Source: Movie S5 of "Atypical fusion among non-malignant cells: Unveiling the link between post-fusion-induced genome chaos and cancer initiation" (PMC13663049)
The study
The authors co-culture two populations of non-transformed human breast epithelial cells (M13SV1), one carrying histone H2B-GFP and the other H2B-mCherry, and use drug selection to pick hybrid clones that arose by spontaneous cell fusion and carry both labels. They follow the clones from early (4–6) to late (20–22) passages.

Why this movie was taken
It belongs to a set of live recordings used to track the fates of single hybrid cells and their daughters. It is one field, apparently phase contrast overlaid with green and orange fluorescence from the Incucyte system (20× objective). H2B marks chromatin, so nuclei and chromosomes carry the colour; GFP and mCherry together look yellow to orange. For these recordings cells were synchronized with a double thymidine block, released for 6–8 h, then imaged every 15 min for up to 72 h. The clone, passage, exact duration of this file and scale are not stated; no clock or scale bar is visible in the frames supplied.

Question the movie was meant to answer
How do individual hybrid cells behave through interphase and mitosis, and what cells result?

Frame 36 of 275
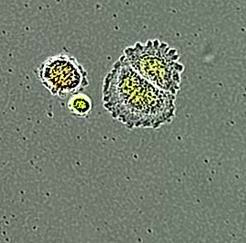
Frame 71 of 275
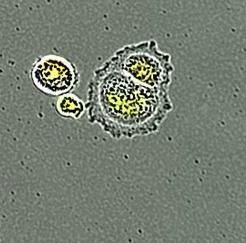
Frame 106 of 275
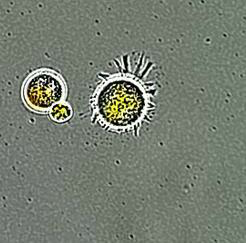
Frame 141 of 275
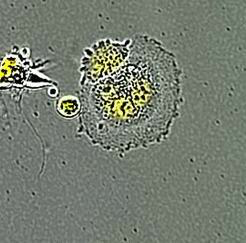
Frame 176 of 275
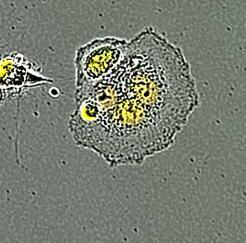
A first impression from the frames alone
Spread sister cell is drawn into its rounding sister at mitotic entry, reversing the first division. Seen: a bright border separates the daughters for many hours. The larger one domes first while its sister stays flat and ruffled (frame 102). By frame 106 there is one sphere, with its longest retraction fibres where the smaller daughter had spread. Measured earlier: the daughters' mCherry-to-GFP ratios, about 0.9 and 1.1, became one value near 1.0. Established: cytokinesis regression makes binucleate cells, but usually soon after division, not about 21 h later at the stated interval. Inference: a persistent bridge may have reopened under mitotic cortical tension, or the membranes re-fused, placing a partner nucleus inside another cell's mitosis. Entosis-like engulfment or stacking could look similar.

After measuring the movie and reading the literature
Dividing cell absorbs its neighbouring sister cell
In one recorded event, about 21 hours after a hybrid breast cell split in two, the larger daughter rounded up to divide and within about 15 to 30 minutes appeared to merge with its flat sister, then gave one cell with three nuclei and one small cell; the source paper's caption already describes this as a mitotic cell fusing with an interphase cell.

What cannot be tested comes first: the file has no membrane, bridge or cytoplasm marker, so membrane continuity and cause are inferred, from one event.

A hybrid cell divides at frames 17-18 into a larger and a smaller daughter that flatten side by side. A border separates them from about frame 25 to 101. At 102 the larger has rounded behind a complete halo while its sister is flat; at 103 there is one teardrop outline; at 104 one sphere. No frame is spliced there. The observation is confirmed: 15-30 minutes, about 21 h after the first division.

Is it merger? The best measure is colour. The small sister's red-to-green ratio is 1.30, the large one's 1.10, their sum 1.17 and the sphere 1.16, with frame-to-frame spread of 0.02-0.04. This order holds at three thresholds, and a bystander does not shift in step. The sphere furrows once into a small one-nucleus cell and a large three-nucleus cell. The small product is 1.16, so it does not look like the swallowed sister let go. I put merger at about 80%.

Several results do not help. Without the halo the sphere is 1.6-2.1 times the mother's volume, but the larger cell alone at 102 was as wide, so my earlier size argument is withdrawn. Summed signal falls in the sphere. The border was unclear at frames 22-24. In S15, three mitotic cells touching neighbours did not merge, so merger at rounding is 1 of 4 contacts counted.

Route is undecided. A bridge never cut could have reopened, or separate membranes could have fused. The closed halo leans to the second; constant sister contact leans to the first. Diverging sister colour is weak, because objects in one later cell also diverge. Cortical tension is untested.

S4 shows a related merger of spread cells. The file supplied as S13 is identical to S4, so it adds no case.

The source paper already reports this: the caption for S5 says a mitotic hybrid cell fuses with an interphase one and produces a multinucleated daughter, which fits the pixels. Refusion is scored and discussed against Hodgkin sister re-fusion. Fig. 3 was not available. The nearest other paper opened, PMC4416800, shows bridge regression between Hodgkin sisters, and sisters that only seemed to fuse. What is left is sister identity, the delay and pooled colour in a single event: a modest refinement.

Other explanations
1. Cell-in-cell engulfment (entosis), about 10%. For: a small round cell emerges at 117-118; size cannot exclude it. Against: entosis usually takes hours (established knowledge); no vacuole outline; the emerging cell's ratio is 1.16 (s.d. 0.04), not 1.30; three nuclei in the large cell.
2. Both sisters rounding pressed together or stacked, about 7%. For: sisters in step could round within 15 min; phase cannot see a flat internal membrane; the sphere is not clearly bigger than the frame-102 cell. Against: one smooth sphere with no cleft for over ten frames, 104 to 115, and one mass with pooled ratio.
3. Never two cells, only a fold in a binucleate cell, about 2%. For: border lost at 22-24. Against: at 102 one part rounds alone behind a complete halo while the other stays spread.
4. Splice, drift or display artefact, about 1%.

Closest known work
PMC13663049 (source, opened in passages): same event and same reading as fusion; sister identity and delay not stated in passages read.
PMC4416800 (nearest other paper opened, passages): Hodgkin KMH2 sisters keep a bridge that later broadens or regresses to give binucleate cells (3.2%); under 1% of sisters only appear to fuse and then round up separately at the next mitosis. Same: sister rejoining by time-lapse. Differs: lymphoma; no merger at next mitotic entry in passages read.
PMC5432067 (opened in passages): cites Rengstl et al. 2013 for incomplete cytokinesis and re-fusion of tethered sisters; the original, PMC3870723, could not be opened.
PMC6721694 (opened in passages): cell-pair fusion in MGC-803 and MCF-7, spontaneous 0.2% and 0.4%, mean duration 123.5 and 46.9 min; paper links fusion to multipolar division. Differs: cancer cells, heat.
PMC11090133, PMC13047055 (search openings only): late cytokinetic regression in hepatocytes; daughter re-coalescence after failed segregation.
PMC1972339 (opening only): experimental fusion of mitotic with interphase cells.
Left as new: sister identity, about one cycle's delay, and colour pooling, for a single event.

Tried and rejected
Volume as proof that both cells are in the sphere: my first, halo-inclusive estimate (1.8-2.5 times the mother) fell to 1.6-2.1 without halo, and the larger cell alone at 102 was as wide, so withdrawn. Fluorescence conservation: sphere reads low, cause untested. Diverging sister ratios as proof of separate cytoplasms: objects in one later cell diverge too. S13 as a second merger: same file as S4. S15's captioned fusion: not identified in frames 1-18, 98-208 as sampled; a three-way division is seen at about 191-194.

